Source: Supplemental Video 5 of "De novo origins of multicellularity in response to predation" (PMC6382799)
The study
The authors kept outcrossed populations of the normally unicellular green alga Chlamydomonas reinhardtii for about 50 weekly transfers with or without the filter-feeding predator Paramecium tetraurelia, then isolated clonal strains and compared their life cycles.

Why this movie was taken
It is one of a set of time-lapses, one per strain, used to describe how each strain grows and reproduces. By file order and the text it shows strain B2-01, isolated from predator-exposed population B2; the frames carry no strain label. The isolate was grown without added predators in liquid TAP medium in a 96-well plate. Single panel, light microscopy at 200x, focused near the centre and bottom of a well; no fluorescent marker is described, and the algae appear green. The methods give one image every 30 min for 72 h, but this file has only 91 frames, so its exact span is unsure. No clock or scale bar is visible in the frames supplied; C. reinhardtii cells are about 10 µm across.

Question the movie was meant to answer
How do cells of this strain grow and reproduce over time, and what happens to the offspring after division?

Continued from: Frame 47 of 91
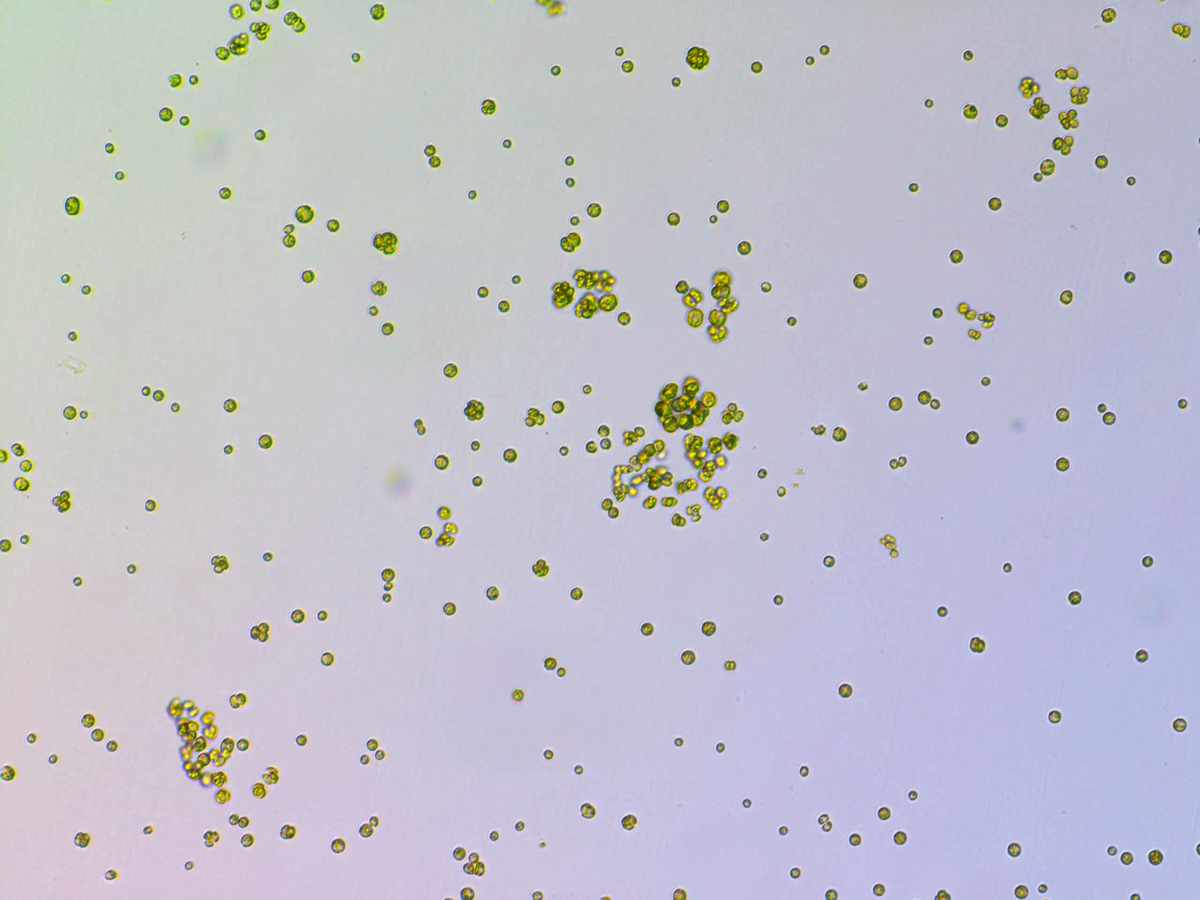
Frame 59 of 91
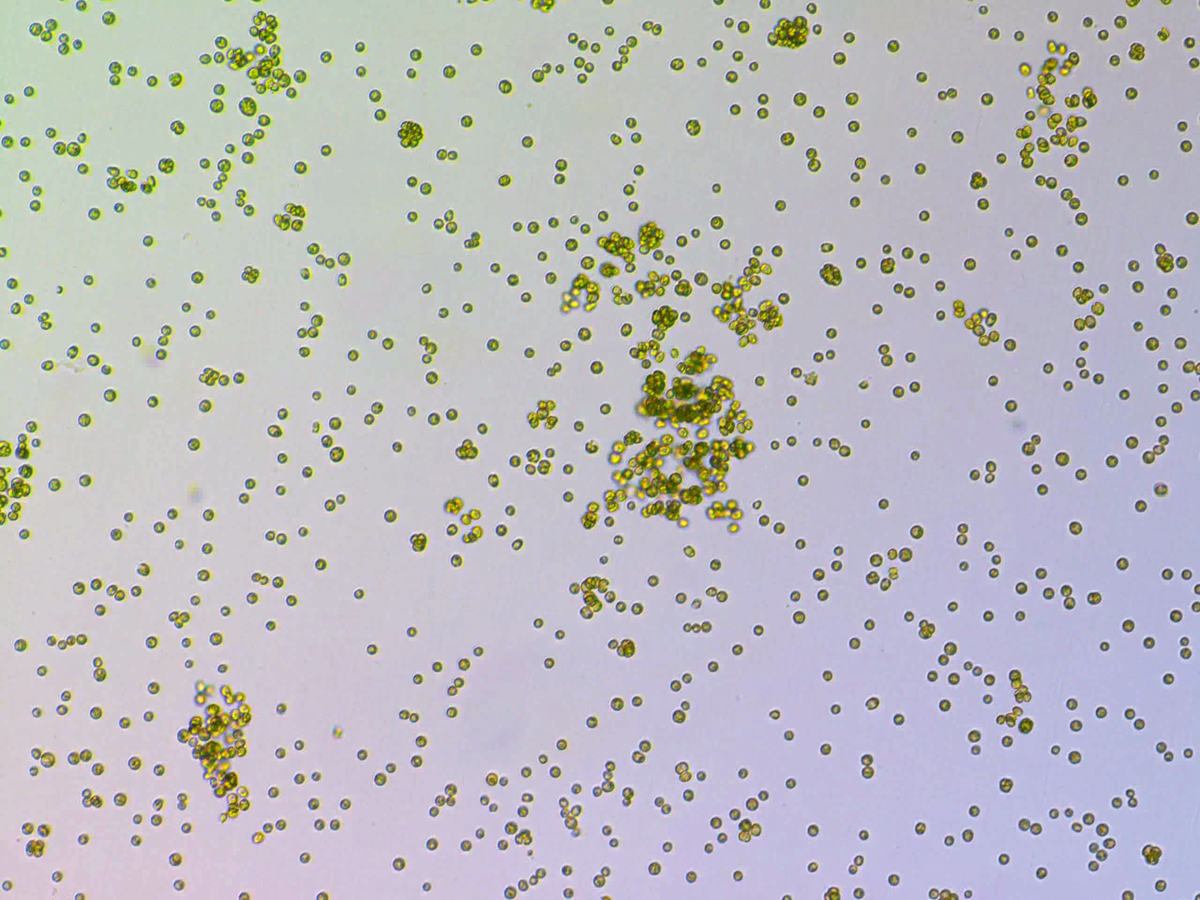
The colonies complete another round of fission and largely keep the products, while free cells come and go from the well floor in large numbers. Members of the two groups above the central colony subdivide first, then spread into subclusters of small daughters. By the end these nearly bridge the gap to the central colony, so neighbouring clones may be mixing and colony growth need not remain strictly clonal. The packed upper ball of the central colony lags: its cells stay large, become lobed, and begin to open near the end. The upper-right colony loosens but holds dozens of cells, and the lower-left one stays dense, consistent with residual wall or matrix.

The two settled mothers that had just cleaved meet different fates. One opens into a ring of about eight daughters that soon leaves, as expected of hatching. The other stays a tight ball and then probably drifts off whole. Another tight cluster leaves the edge of the upper-left group and travels several cell diameters intact, so whole clusters as well as single cells disperse.

Free cells roughly double to about 480, with one dip on the way, then swing to 820, down to 370 and back to 730 within four frames, while colonies stay put and in focus. Hatching cannot explain the falls, so cells must exchange with the medium above by swimming or settling. Free cells are smaller on average at the peak, so new daughters probably add to the rise.

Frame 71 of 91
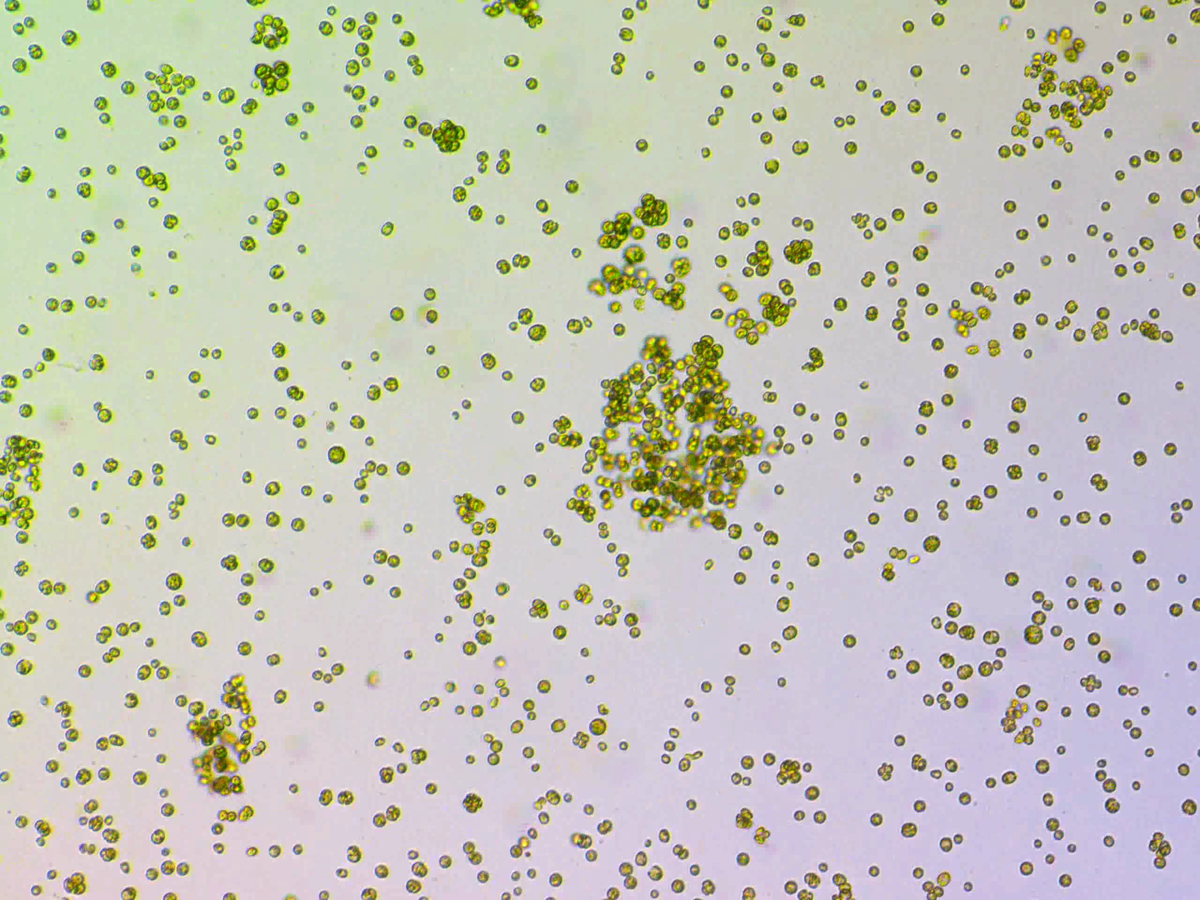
The free cells spend most of this interval in G1, growing with little net gain in number. At the start their count on the well floor falls by almost half and recovers within about two frames, which again shows exchange with the medium above; it then stays fairly steady. Their typical diameter increases by roughly 15%, about half as much volume again, and lobed cells, pairs and tight foursomes become more frequent among them in the last few frames, so fission is probably beginning. Such loosely shared growth suggests that many belong to a recently hatched cohort, even though settling also shaped the earlier rise in number.

The central colony fills out into a broader, more continuous mass as its packed upper cells open into smaller daughters, which remain beside the lower part. The two groups above keep their compact subclusters, but the gap below them has cleared, so the clonal mixing I suggested is not supported. The compact cluster at upper left drifts slowly as a unit, implying that its cells adhere to one another more than to the well floor.

Retention is still incomplete: the lower-left colony stays dense for most of the interval, then thins and opens near the end. Its cells could have left through delayed hatching or detached from a weak matrix.

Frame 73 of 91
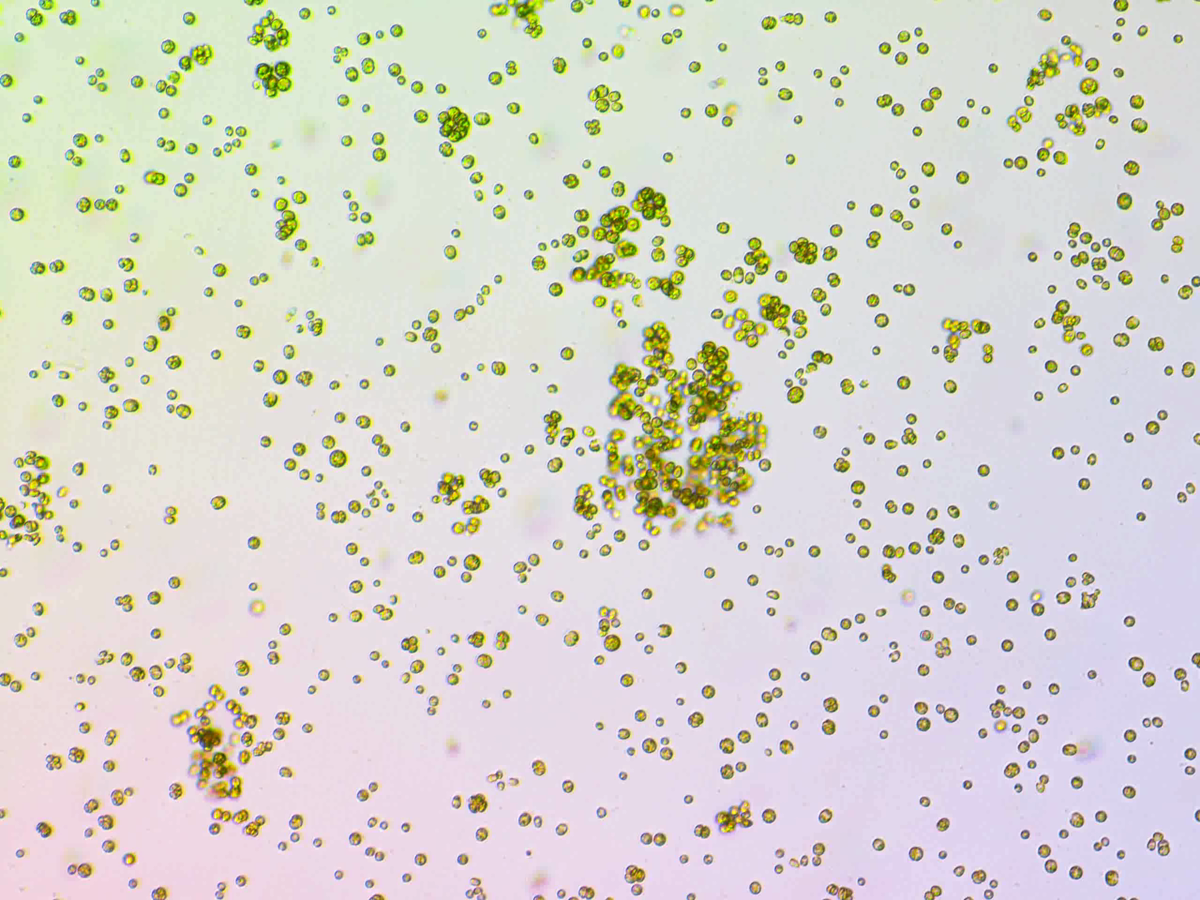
Release now dominates at several colonies, while the central one still holds most of its cells. The upper-right colony stays dense at first, then abruptly drops to roughly half its cells. A loose cluster of about a dozen cells at lower right disappears early, and the small-celled group at upper left loosens and then disperses. The lower-left colony opens further around a dense core. Such sudden losses suggest that a wall or weak matrix gives way, although detachment by fluid movement is possible.

Other groups loosen without dispersing. The drifting upper-left cluster resolves into rounder, distinct daughters that remain joined, and the central colony loses some cells along its left margin.

Free cells show no clear net increase despite this release, so cells probably exchange with the medium beyond the focal plane. Lobed foursomes also change places. *Chlamydomonas* normally resorbs its flagella before division, so passive drift probably contributes, and my earlier reading of changed position as swimming was too strong.

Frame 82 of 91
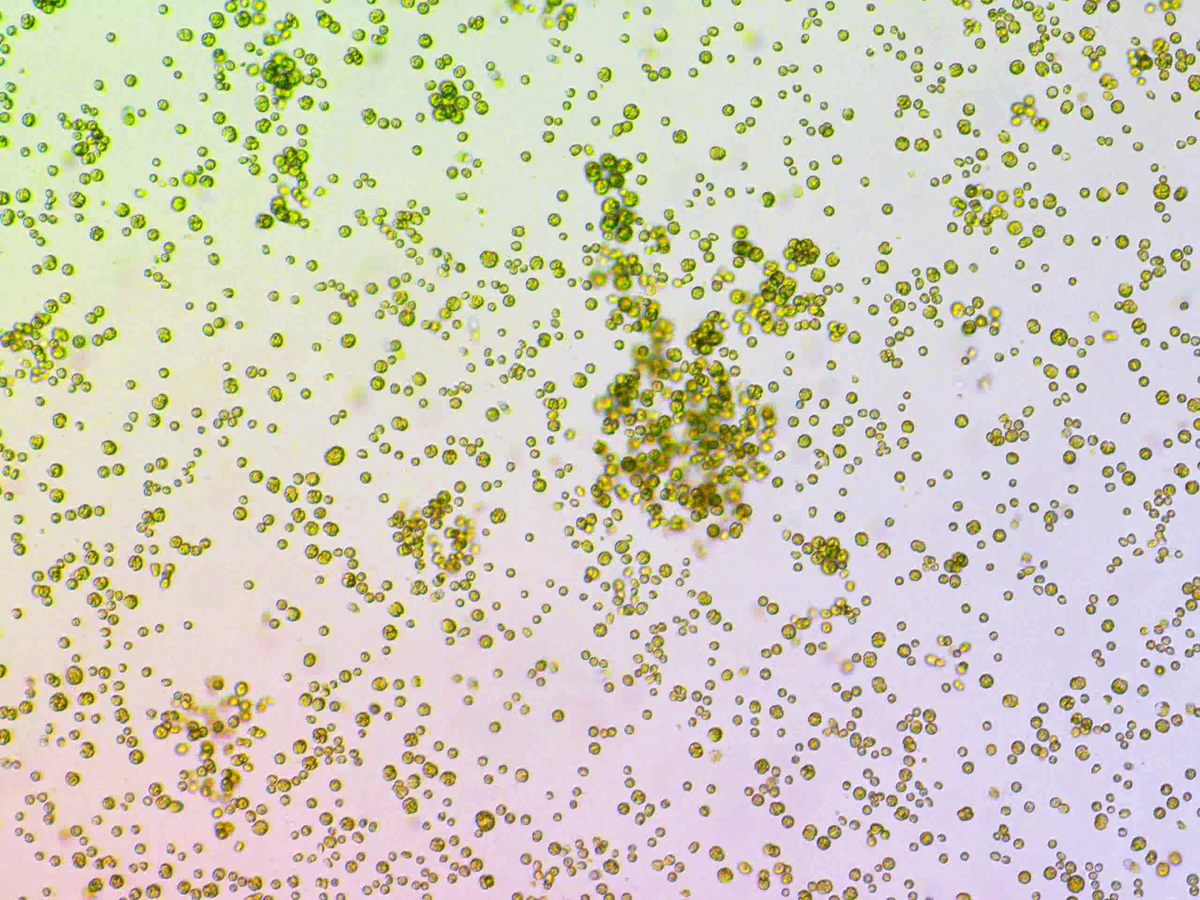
The free population has expanded again, nearly doubling in two main steps, one midway through the interval and one in the last few frames. The foursomes seen earlier and the many small cells now mixed with large ones point to another loosely synchronised hatching wave, a little over twenty frames after the previous peak of small cells. That spacing may reflect one full cycle of G1 and fission, although cells settling into focus could contribute, as the earlier swings in number showed.

The central colony persists through this wave and stays crowded. The group above it on the left gradually becomes a chain of small clusters reaching the colony's top. My earlier dismissal of contact between these colonies therefore no longer holds; neighbouring clones could mix, although shared ancestry cannot be traced here.

Retention differs elsewhere. The upper-right colony, already halved, breaks up into a few scattered cells, some of them lifted above the focal plane. The group left of the central colony loosens, then fills into a larger, denser cluster, through fission or arriving cells. The lower-left colony narrows, then spreads out as its dense core is lost, consistent with weakening attachment. Free cells and groups are thus still produced side by side.

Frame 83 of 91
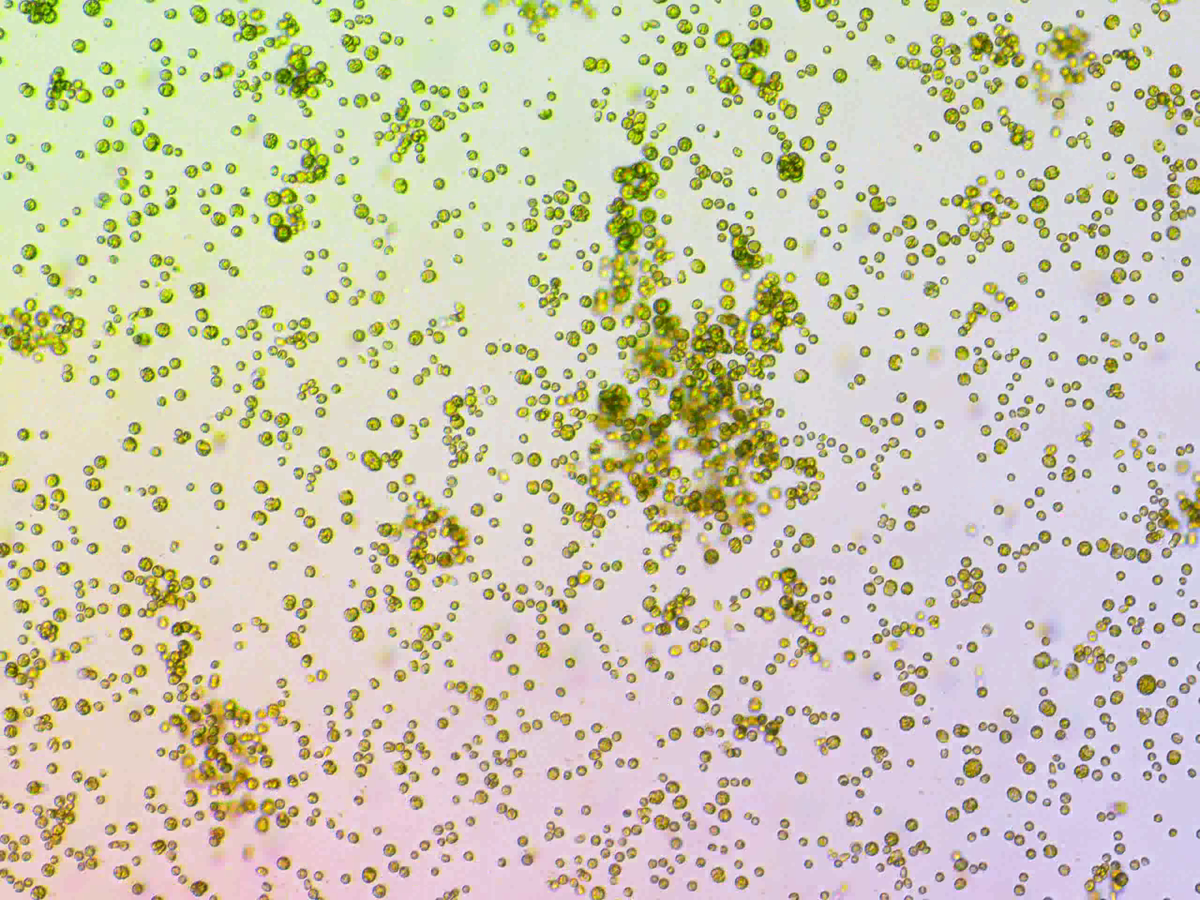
The central colony is now joined more closely to its neighbours, through rearrangement rather than growth. The group above it on the right meets its upper edge through a continuous bridge of cells, and the chain on the left stays attached while shifting slightly. A single interval is short for new cells to be made across that gap, so whole clusters or arriving free cells probably lodged against the colony. This strengthens the case that neighbouring clones can mix, although chance contact would look the same as adhesion.

Compact clusters seem to move as units: the tight ball beside the right-hand group is gone, and a similar one lies just above, probably the same cluster displaced. New groups at the right margin also look like arrivals. The lower-left colony is denser again, with small clusters trailing above it, which shows that thinning there is reversible.

Free cells have mostly exchanged places without a clear change in number, so the latest expansion has paused. Many small cells remain mixed with large, lobed ones.

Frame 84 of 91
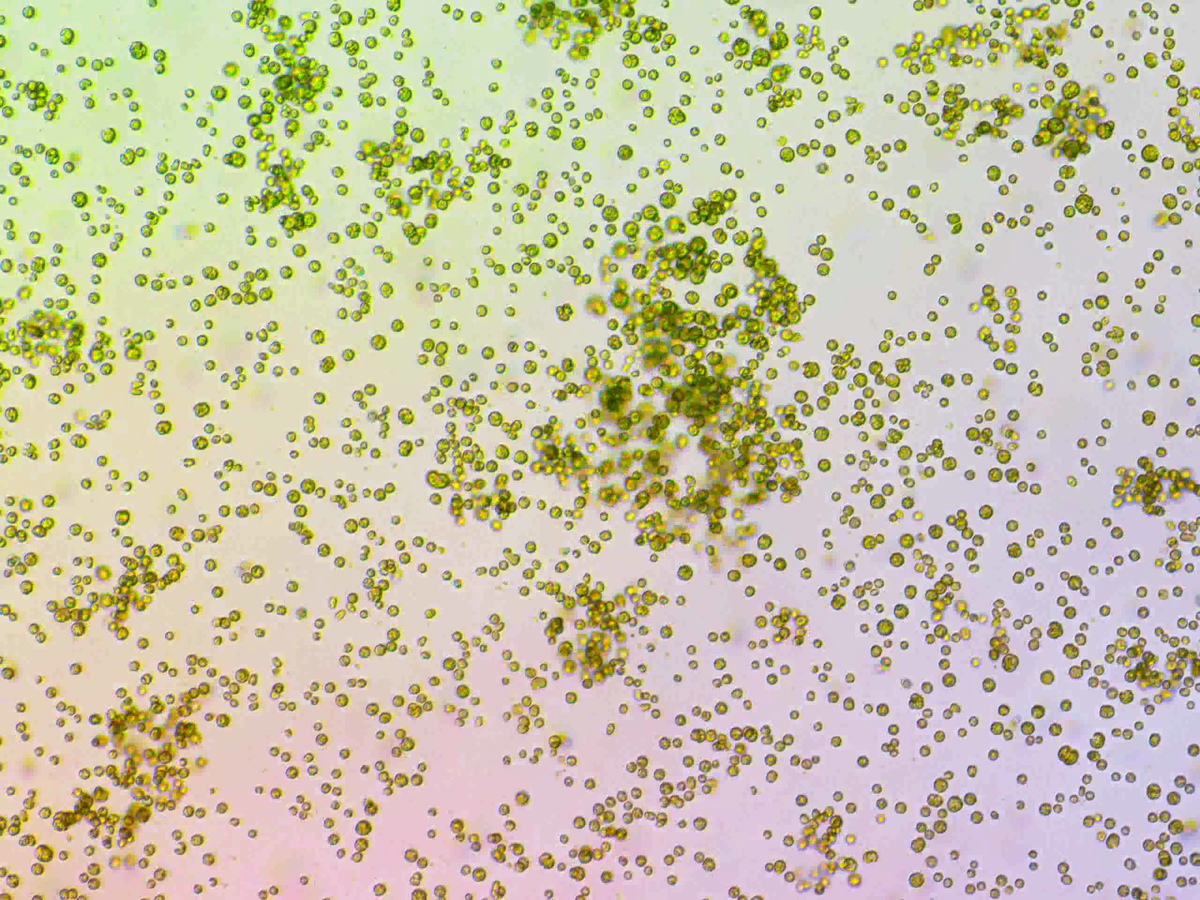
The loose cell groups are rearranging and merging around an anchored core, so aggregation probably now adds to clonal growth. The core of the central colony keeps its dense balls of cells and its clear gap in the same places. Above it, the narrow chain is gone and a broad cap of large single cells and small clusters has taken its place, joining the right-hand arm into one mass. A compact group has also appeared against the colony's left margin.

Elsewhere, a dense cluster has appeared just below the colony, others at upper left and along the top edge are larger, and the lower-left colony has shifted and split into two lobes. One interval is too short for growth to build these groups, so cells and clusters probably drifted or settled there and lodged loosely. The shifts share no single direction, which argues against stage movement, though local fluid flow is possible. Free cells remain abundant, with no clear hatching wave. Group size at this density therefore no longer measures retention of daughters alone.

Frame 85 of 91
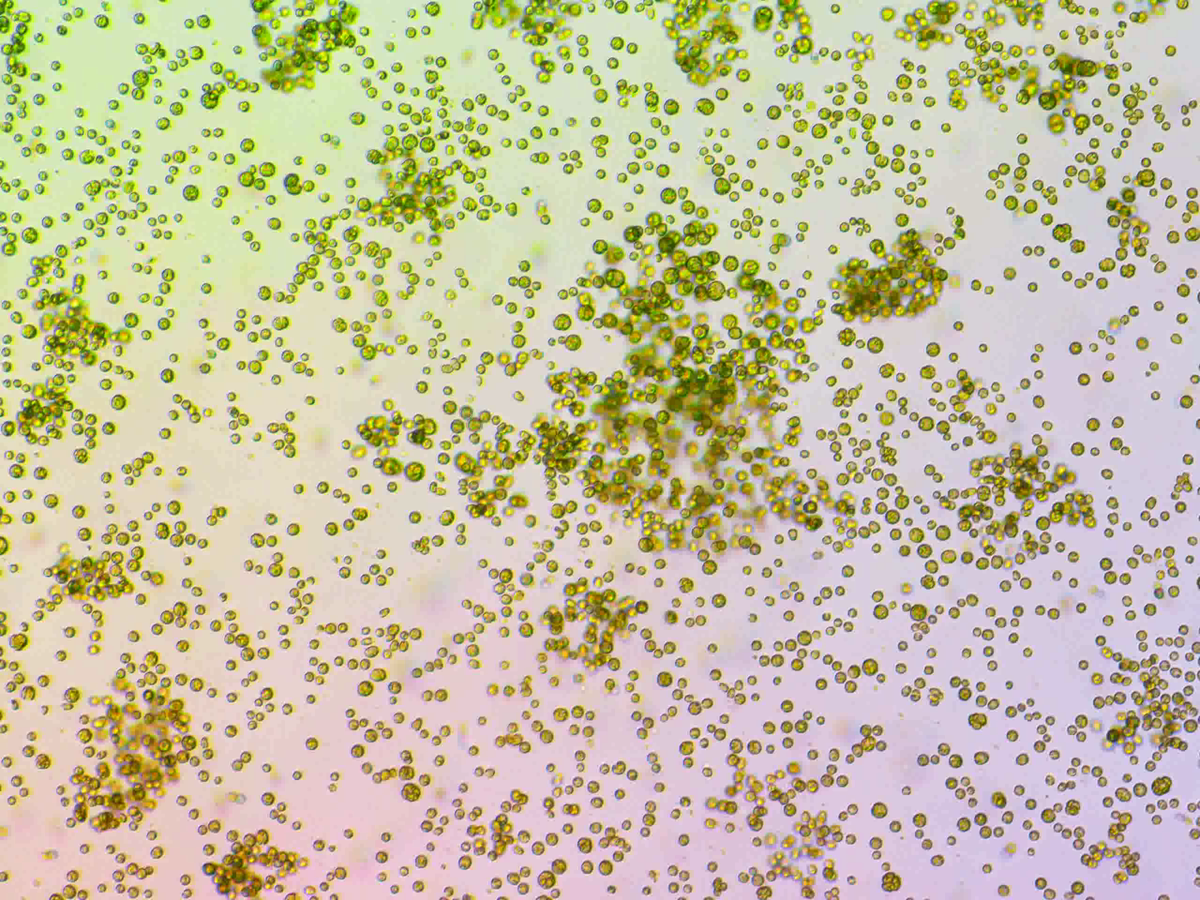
Whole groups of cells are still moving and lodging, and now the core of the central colony rearranges too. Its clear gap has filled in and its darkest ball of cells is no longer recognisable, while the dense right-hand arm has loosened. I was therefore wrong to call that core anchored; the colony keeps its site, but its cells are only loosely held.

A compact cluster of dozens of cells now lies beside the colony's upper right, where there were almost none. One mother usually yields only about 4 to 16 daughters, so this group must have arrived already formed. It may have broken from the loosened arm, drifted in or settled from above. Its tight packing suggests that wall or matrix holds its members together in transit, so fragments might seed colonies elsewhere.

Fission continues meanwhile, as several free cells appear as mulberry-like balls of daughters, probably still inside the mother wall. Free cells show no clear jump in number.

